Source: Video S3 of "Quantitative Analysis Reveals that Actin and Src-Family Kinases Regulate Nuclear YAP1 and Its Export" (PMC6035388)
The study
The authors use photobleaching and mathematical modelling to measure how the transcriptional regulator YAP1 moves, binds and shuttles between cytoplasm and nucleus in mouse mammary fibroblasts, either normal (NF1) or from a mammary carcinoma (CAF1).

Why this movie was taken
It is a fluorescence recovery after photobleaching (FRAP) experiment in the cytoplasm. Cells stably express YAP1 fused to the yellow fluorescent protein EYFP; brightness reports the amount of unbleached EYFP-YAP1. Top row: an NF1 cell; bottom row: a CAF1 cell. Left: greyscale; right: apparently the same images in false colour (colour scale not stated). The circle presumably marks the bleached region. Three images were taken first, then the region was bleached for 2.9 s at maximum laser power, then images were taken every 60 ms. The printed clock runs from 0.00 to 17.79 s and appears to include the bleaching period. Confocal microscope, 63x objective. Scale bar 4 µm.

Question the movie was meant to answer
After bleaching a spot in the cytoplasm, does the EYFP-YAP1 signal there change over time, how fast and how completely, and does this differ between NF1 and CAF1?

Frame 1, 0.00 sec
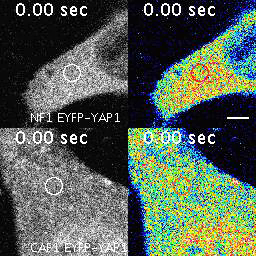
YAP1 is a transcriptional co-regulator that carries mechanical and Hippo-pathway cues to the genome. In the nucleus it partners with TEAD factors. In the cytoplasm, LATS-phosphorylated YAP1 can bind 14-3-3 proteins, and other pools associate with junctional or cytoskeletal partners. Whether cytoplasmic YAP1 is anchored or simply roams is what this experiment probes. Bleaching destroys EYFP fluorescence but leaves the protein in place, so signal returns to the spot only if unbleached EYFP-YAP1 moves in from the surrounding cytoplasm. Free diffusion should refill a circle about 3 µm wide within a second or so, while binding would slow the refilling or leave it incomplete.

Both fibroblasts are still in their unbleached steady state. In the NF1 cell, EYFP-YAP1 fills the cytoplasm out to the tapering end, and the circled region is as bright as its neighbours. A zone deeper in the cell, at about 60% of the cytoplasmic level, is probably the nucleus, though no nuclear marker confirms it. The CAF1 cytoplasm is filled almost evenly, with no gradient leading to the circle, and a rounded region about 1.3 times brighter is probably its nucleus. The two cells would then hold YAP1 on opposite sides of the balance. Most of the grain is detector noise, so a single frame cannot show YAP1 clusters, but a compact bright focus on the CAF1 margin stands clear of it.

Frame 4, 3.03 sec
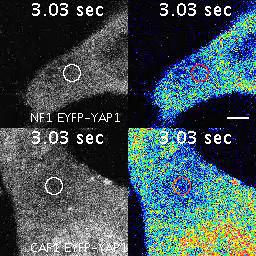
In both fibroblasts EYFP-YAP1 has been moving through the bleached spot faster than the laser could confine the loss. This is the first view after the 2.9 s bleach, and neither cell shows a sharp dark disc. In NF1 the circle has fallen to about 45% of its starting signal, and the tapering end, several micrometres away, to about 65%. The CAF1 cell has a broad trough, near 48% in the circle and grading up to almost untouched cytoplasm about ten micrometres away. Firmly anchored protein would have left a sharper hole, as chromatin-bound H2B-GFP does in a companion recording, so a large pool is probably diffusing: bleached molecules left and fresh ones entered to be bleached in turn. Stray laser light outside the circle may also contribute.

NF1's more general dimming need not mean faster YAP1, since a narrow cell end holds a smaller reservoir. Both probable nuclei have lost little, so bleaching the cytoplasm has changed the contrasts: the CAF1 nucleus now stands out strongly, while the NF1 nucleus nearly matches the depleted cytoplasm beside it. Nuclear YAP1 has therefore exchanged much less than cytoplasmic YAP1 has mixed. Further recovery must now draw on more distant unbleached protein.

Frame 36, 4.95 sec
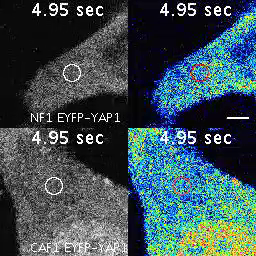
In both fibroblasts, mobile EYFP-YAP1 is redistributing through the cytoplasm and flattening the gradient left by the bleach. The NF1 circle climbs from about 45% to 55% of its starting signal and nearly matches its surroundings, while the far tip falls from about 65% to 55%, as expected if that small pool is sharing its unbleached protein. The CAF1 circle climbs from about 48% to 63%, most of it within the first second, while cytoplasm some ten micrometres away falls from about 95% to 85%, so the refilling is being paid for by distant donors. A broad dim zone remains. Smoothing several micrometres within two seconds fits diffusion with at most brief binding. The noise and different cell shapes prevent a fair rate comparison between the two cells.

CAF1's brightest region stays distinct, with a rounded border, supporting its reading as a nucleus enriched in YAP1. Exchange across the nuclear envelope is then slower than cytoplasmic mixing, so the nucleus would contribute little to this early refilling.

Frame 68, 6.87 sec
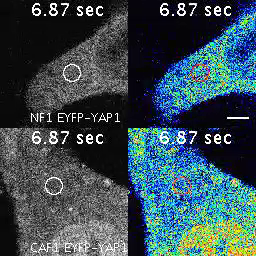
EYFP-YAP1 has passed its fast refilling phase, and each circle holds its level over these two seconds. In the NF1 cell, the circle stays indistinguishable from adjacent cytoplasm, on a shallow slope from the dimmer tip to the brighter cell body, and the tip keeps losing a little. In the CAF1 cell, the broad dim zone persists with no visible rim at the circle. A large anchored YAP1 pool would have left a dark disc matching the bleached area, so most cytoplasmic YAP1 here appears mobile.

Distant parts of the CAF1 cell are still dimming by a few percent, both the cytoplasm far from the spot and the probable nucleus. Slower long-range sharing of bleached and unbleached protein is therefore probably still under way, with some loss to scanning. The nucleus keeps its border while this happens, so it exchanges YAP1 slowly compared with local cytoplasmic mixing. A small bright patch at the CAF1 cell margin also stays put, perhaps a thicker fold or a local YAP1 accumulation. A small bound fraction in the circles could still hide in the noise.

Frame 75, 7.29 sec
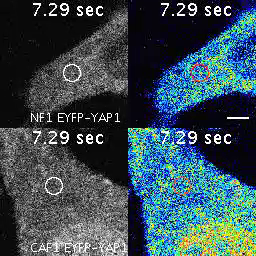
Neither fibroblast shows a change in EYFP-YAP1 beyond frame-to-frame noise over these 0.4 s. The circled cytoplasm still matches its surroundings in NF1, and the broad dim zone persists in CAF1. This steadiness does not mean the molecules have stopped. At diffusion rates typical of cytoplasmic proteins this size, YAP1 could cross the circle within this interval, so molecules are probably still exchanging there without any net gain in brightness.

The remaining CAF1 gradient, rising from the circle toward the probable nucleus, spans many micrometres. Diffusion time grows with the square of distance, so it should level far more slowly than the spot refilled. Cell thickness cannot explain much of it, because before the bleach the circle was as bright as the cytoplasm that now outshines it; the circle has reached only about three quarters of that distant level. The nuclear region looks less sharply outlined now, but its brightness flickers with the noise, so this is not evidence that YAP1 is leaving.

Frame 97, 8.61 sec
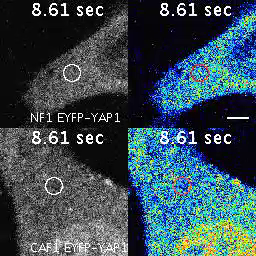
EYFP-YAP1 stays on its plateau in both fibroblasts, with no change in either circle beyond the flicker between frames. The NF1 circle still blends into its surroundings. In the CAF1 cell the circle looks slightly dim at times, but so do nearby patches of cytoplasm, so this is not evidence of a bound pool.

The rounded CAF1 region is clearly outlined again, so its blurring in the last note was indeed noise. A small darker area inside it recurs and could be a nucleolus, since many nucleoplasmic proteins are sparse there. That would strengthen its reading as a nucleus enriched in YAP1, though without a DNA marker it remains an inference. Its persistent contrast fits slow exchange across the envelope, but nuclear import and export balancing each other would look the same.

The bright patch at the CAF1 margin also holds its place, so it is a real local feature, whether a thicker ruffle or a YAP1 accumulation.

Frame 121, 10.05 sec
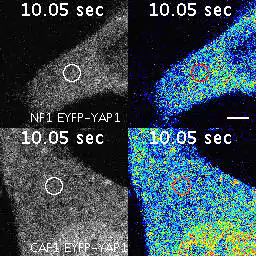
Neither circle gains net EYFP-YAP1 over these 1.4 s, and the CAF1 circle, sometimes slightly dim before, matches the nearby cytoplasm. This again argues against a large pool held in place there, though a small or rapidly exchanging bound fraction would not show by eye.

The two cells keep opposite patterns: EYFP-YAP1 stays sparse in the deeper zone of NF1 and enriched in the rounded region of CAF1. Both regions have nevertheless dimmed slowly since the bleach, CAF1's from about 97% to 82% of its starting level and NF1's from about 87% to 75%. Scanning explains part of this, and the rest is probably unbleached YAP1 leaving the nuclei while bleached YAP1 enters. The cells probably differ in how import, export and retention balance. Other work finds more nuclear YAP in fibroblasts activated by cancer cells (PMC6438594), but one cell of each type cannot establish that here.

The darker area inside the CAF1 region stays in place, about a quarter dimmer than the nucleoplasm around it, even when single frames hide it, which supports a nucleolus. The marginal patch flickers with the noise but does not lose YAP1.

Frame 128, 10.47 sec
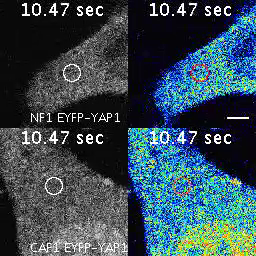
Neither fibroblast shows a net change in EYFP-YAP1 over these 0.4 s, and both circles still match their surroundings. The CAF1 circle dims briefly partway through and then matches its surroundings again. A dip that reverses within a frame or two is noise, not loss or release of YAP1.

The small patch at the CAF1 margin is clearly bright again, so its fainter look was flicker. Its persistence carries information: free YAP1 concentrated in a spot about a micrometre wide should disperse in well under a second. If the margin were simply thicker there, with more freely moving protein in the light path, the patch would have faded in step with its surroundings. The cytoplasm beside it has lost about 30% since before the bleach, yet the patch's extra signal has lost only about a tenth. Its fluorescence therefore exchanges poorly with the mobile pool, as expected for retained YAP1 or a YAP1-containing compartment, although native fluorescence of some organelle would look the same.

The deeper NF1 zone stays dim and the rounded CAF1 region stays bright. Nuclear exchange is too slow to show over 0.4 s.

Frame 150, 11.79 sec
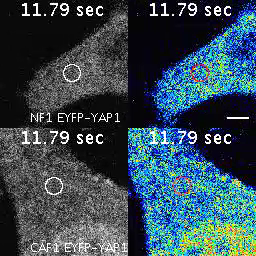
Each circle of EYFP-YAP1 holds its level against adjacent cytoplasm over these 1.3 s. Nearly nine seconds after the bleach, the CAF1 circle still shows no dark imprint. If much of the YAP1 there were bound for many seconds, the bleached molecules would still be marking the spot, so any sizeable bound pool must release and rebind YAP1 faster than that. Rapid binding of this kind would slow apparent diffusion without leaving a hole, and only the fitted early recovery curve could reveal it.

The CAF1 margin carries a fainter spot about 2.5 to 3 µm from the persistent patch. It sinks into the noise in single frames, but it has been near this place since before the bleach, so the edge holds more than one lasting focus, possibly small compartments or local YAP1-binding sites. The probable nuclei keep their opposite contrasts.

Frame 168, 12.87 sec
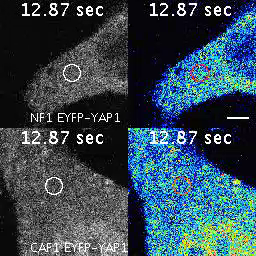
Each circle still matches the cytoplasm around it over this 1.1 s, so local exchange of EYFP-YAP1 remains complete as far as the eye can tell. Repeated scanning probably bleaches a little EYFP throughout both cells. With YAP1 mixing this quickly, that loss would be shared by the circle and its surroundings, so their match is better evidence of completed local exchange than absolute brightness.

The second spot on the CAF1 margin recurs near the persistent patch, so the edge does carry more than one focus. The main focus keeps its place, but the fainter one wanders by a few tenths of a micrometre and now lies a little nearer the cell edge than it did just after the bleach. Such loose movement fits a small vesicle or other tethered compartment better than a fixed fold, although the spot is faint and its position uncertain.

The dim deeper zone of NF1 is still flanked by brighter cytoplasm, consistent with a YAP1-poor nucleus, while the CAF1 nuclear candidate stays enriched.

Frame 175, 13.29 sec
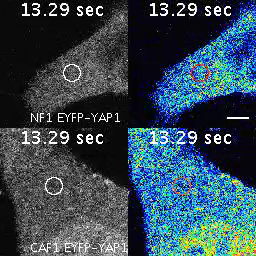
Neither fibroblast shows a net change in EYFP-YAP1 over these 0.4 s. The NF1 circle still blends into the surrounding cytoplasm. The CAF1 circle looks a little dim at the end, but similar dips have come and gone between neighbouring frames, so this is no sign of YAP1 leaving.

The small darker area inside the rounded CAF1 region is visible at both ends of the interval, in the same place and surrounded by brighter signal. A nucleolus, a dense compartment that many nucleoplasmic proteins largely avoid, would keep a fixed position like this even while YAP1 moved freely around it. A DNA or nucleolar marker would be needed to confirm it.

The main CAF1 marginal focus keeps its position. Its fainter companion is unusually bright and lies roughly half a micrometre closer to the cell edge than just after the bleach, so it is probably a small mobile or loosely tethered structure and not a fold of the margin.

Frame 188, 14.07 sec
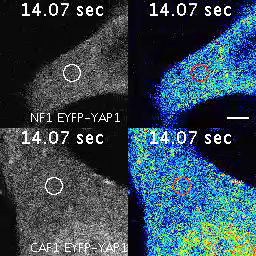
Each circle of EYFP-YAP1 matches the cytoplasm around it over these 0.8 s, including the CAF1 circle, which was slightly dim at the start. The long gradient rising from the CAF1 circle toward the probable nucleus is shallower than it was: the circle has gone from about half the distant cytoplasm's brightness just after the bleach, through three quarters at 5 s, to about four fifths now. The two were equal before the bleach, so what remains is mostly unfinished long-range mixing, not cell thickness. The circle reaches this closer match mainly because the distant cytoplasm keeps dimming, as its unbleached protein is shared out and scanning takes a little.

The small darker area inside the CAF1 nuclear candidate is hard to see in single frames but is as dim as before across the interval, so the nucleolus reading stands, still without a marker. The main marginal focus holds its place throughout, while its fainter neighbour is close to the noise. NF1's deeper zone remains YAP1-poor.

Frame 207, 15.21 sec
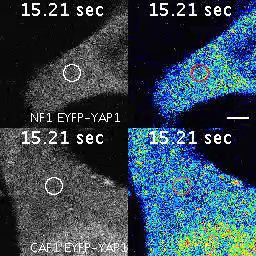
Each circle of EYFP-YAP1 still matches the cytoplasm beside it over these 1.1 s. NF1's deeper zone remains YAP1-poor and the rounded CAF1 region remains enriched, but neither is static: since the bleach the CAF1 nuclear candidate has slipped from about 97% to 75% of its starting signal and NF1's from about 87% to 71%. Losses of this size exceed the scanning loss expected from companion recordings, so unbleached YAP1 is probably leaving both nuclei while bleached YAP1 enters.

Size may help explain why this takes so much longer than cytoplasmic mixing. EYFP-YAP1 should weigh about 80 kDa, and proteins that large generally cross nuclear pores slowly unless transport receptors carry them. In keratinocytes a tagged YAP1 leaves the nucleus faster than smaller mCherry, which indicates active export (PMC8313864). The bleach was cytoplasmic, however, and signal from cytoplasm above and below the nucleus also contributes, so this movie gives no clean export rate.

The fainter focus on the CAF1 margin persists near the main one, shifting slightly, which favours a small loosely tethered structure over a fold.

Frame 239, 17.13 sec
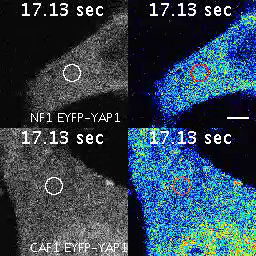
Each circle of EYFP-YAP1 still matches the cytoplasm beside it, about 14 s after the bleach. Almost all the visible refilling happened in the first couple of seconds, so by eye the mobile pool dominates in both cells. Since then the circles have drifted down by a few percent while distant CAF1 cytoplasm and both probable nuclei have dimmed more, so slow whole-cell sharing and scanning loss continue beneath the apparent steadiness. Any NF1-CAF1 difference in diffusion or brief binding would lie in the early phase and needs curve fitting across many cells.

The small darker area inside the CAF1 nuclear candidate is plain again in its earlier place, ringed by brighter signal. Its fixed position and depth favour a YAP1-poor structure such as a nucleolus over chance noise, though still without a marker. NF1's deeper zone remains YAP1-poor between brighter strips of cytoplasm.

The main CAF1 marginal focus persists. Its fainter neighbour is hard to see in single frames but is still there over the interval as a whole.

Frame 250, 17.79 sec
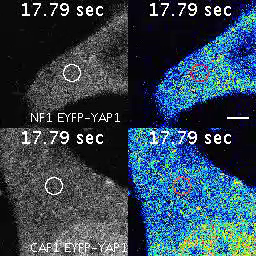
EYFP-YAP1 ends the recording locally even in both fibroblasts, with no net change over these last 0.7 s. About 15 s after the bleach, neither circle stands out from the adjacent cytoplasm. The visible answer is therefore that most cytoplasmic YAP1 in both cells is mobile and refills a spot within a couple of seconds. Because the cytoplasm is a finite pool and the long bleach depleted it well beyond the circle, matching the neighbours does not mean regaining the original brightness: the NF1 circle ends near 52% and the CAF1 circle near 57% of their starting signals. A small bound pool, or a modest NF1-CAF1 difference in mobility, remains beyond what the eye can judge.

NF1's deeper zone stays YAP1-poor and the probable CAF1 nucleus stays enriched, but both have lost roughly a quarter of their early post-bleach signal, which probably reflects slow nuclear exchange plus scanning loss. The main CAF1 marginal focus flickers but stands out from its surroundings at least as strongly as before, because the mobile pool around it has thinned while the focus has kept most of its own signal.

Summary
YAP1 moves between cytoplasm and nucleus, and how freely it moves depends on what it binds. At 0.00 s EYFP-YAP1 fills both fibroblasts. The probable NF1 nucleus holds about 60% of the cytoplasmic level, while the probable CAF1 nucleus is about 1.3 times brighter than its cytoplasm. In the first post-bleach view (3.03 s) signal has fallen well beyond each circle, to about 45-48% inside it, probably because mobile YAP1 carried the loss outward during the 2.9 s bleach, perhaps with some stray light. By about 5 s most local refilling is over, and from then to 17.79 s both circles match adjacent cytoplasm apart from noise.

The later phase is quiet but not static. Distant CAF1 cytoplasm falls from about 85% at 5 s to 68% at the end, the NF1 tip from 55% to 44%, and both probable nuclei also dim, so bleached and unbleached protein are still being shared over long distances, with some loss to scanning. The bleach also changed the nuclear contrasts: by dimming the cytoplasm it exaggerated CAF1's enrichment and briefly almost hid NF1's depletion.

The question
The movie answers this partly. EYFP-YAP1 signal in the circle does recover in both cells, mostly within about two seconds: NF1 from about 45% to 55% of its starting level, CAF1 from about 48% to 63%. It then drifts slowly down to about 52% and 57%. Recovery is essentially complete relative to neighbouring cytoplasm, but incomplete relative to 0.00 s. The lack of a lasting dark disc at 7.29 s and later argues against a large pool bound for many seconds; chromatin-bound H2B-GFP in a companion recording keeps a sharp hole. A small or briefly bound pool could escape notice. The CAF1 circle refills somewhat sooner (half-time about 0.3 s against 0.8 s), but with one noisy cell of each type, different shapes and different depletion, this is not a reliable NF1-CAF1 difference. The decisive evidence would be early intensity curves, corrected for whole-cell loss and fitted across many cells.

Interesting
First, both probable nuclei keep a distinct YAP1 level while the cytoplasm mixes, yet lose about a quarter of their early post-bleach signal by 17.79 s (CAF1 97% to 72%, NF1 87% to 66%). Cytoplasm in companion recordings lost only about 10%, so slow nucleocytoplasmic exchange over tens of seconds is probably visible here. Signal from cytoplasm above and below the nucleus may contribute; confidence is moderate. A DNA marker, with continuous cytoplasmic bleaching while following nuclear loss, with and without the export inhibitor leptomycin B, would test it.

Second, NF1's tip starts the post-bleach period brighter than the circle, gives up protein to it, and ends dimmer than cytoplasm nearer the cell body. A dead-end process with little reservoir would do this, though slight retraction or focus drift is an alternative; confidence is low to moderate. Bleaching the tip in cells also expressing an inert fluorescent protein of similar size would separate geometry from YAP1 binding.

Third, the main focus on the CAF1 margin lasts throughout. The cytoplasm beside it loses over a third of its signal, but the extra signal of the focus falls by only about a tenth or less, so it is unlikely to be a fold filled with mobile YAP1. Retained YAP1, a compartment or native fluorescence could explain it. A fainter neighbour wanders by about half a micrometre. Imaging cells without EYFP, adhesion and vesicle markers, and FRAP on the focus would help.

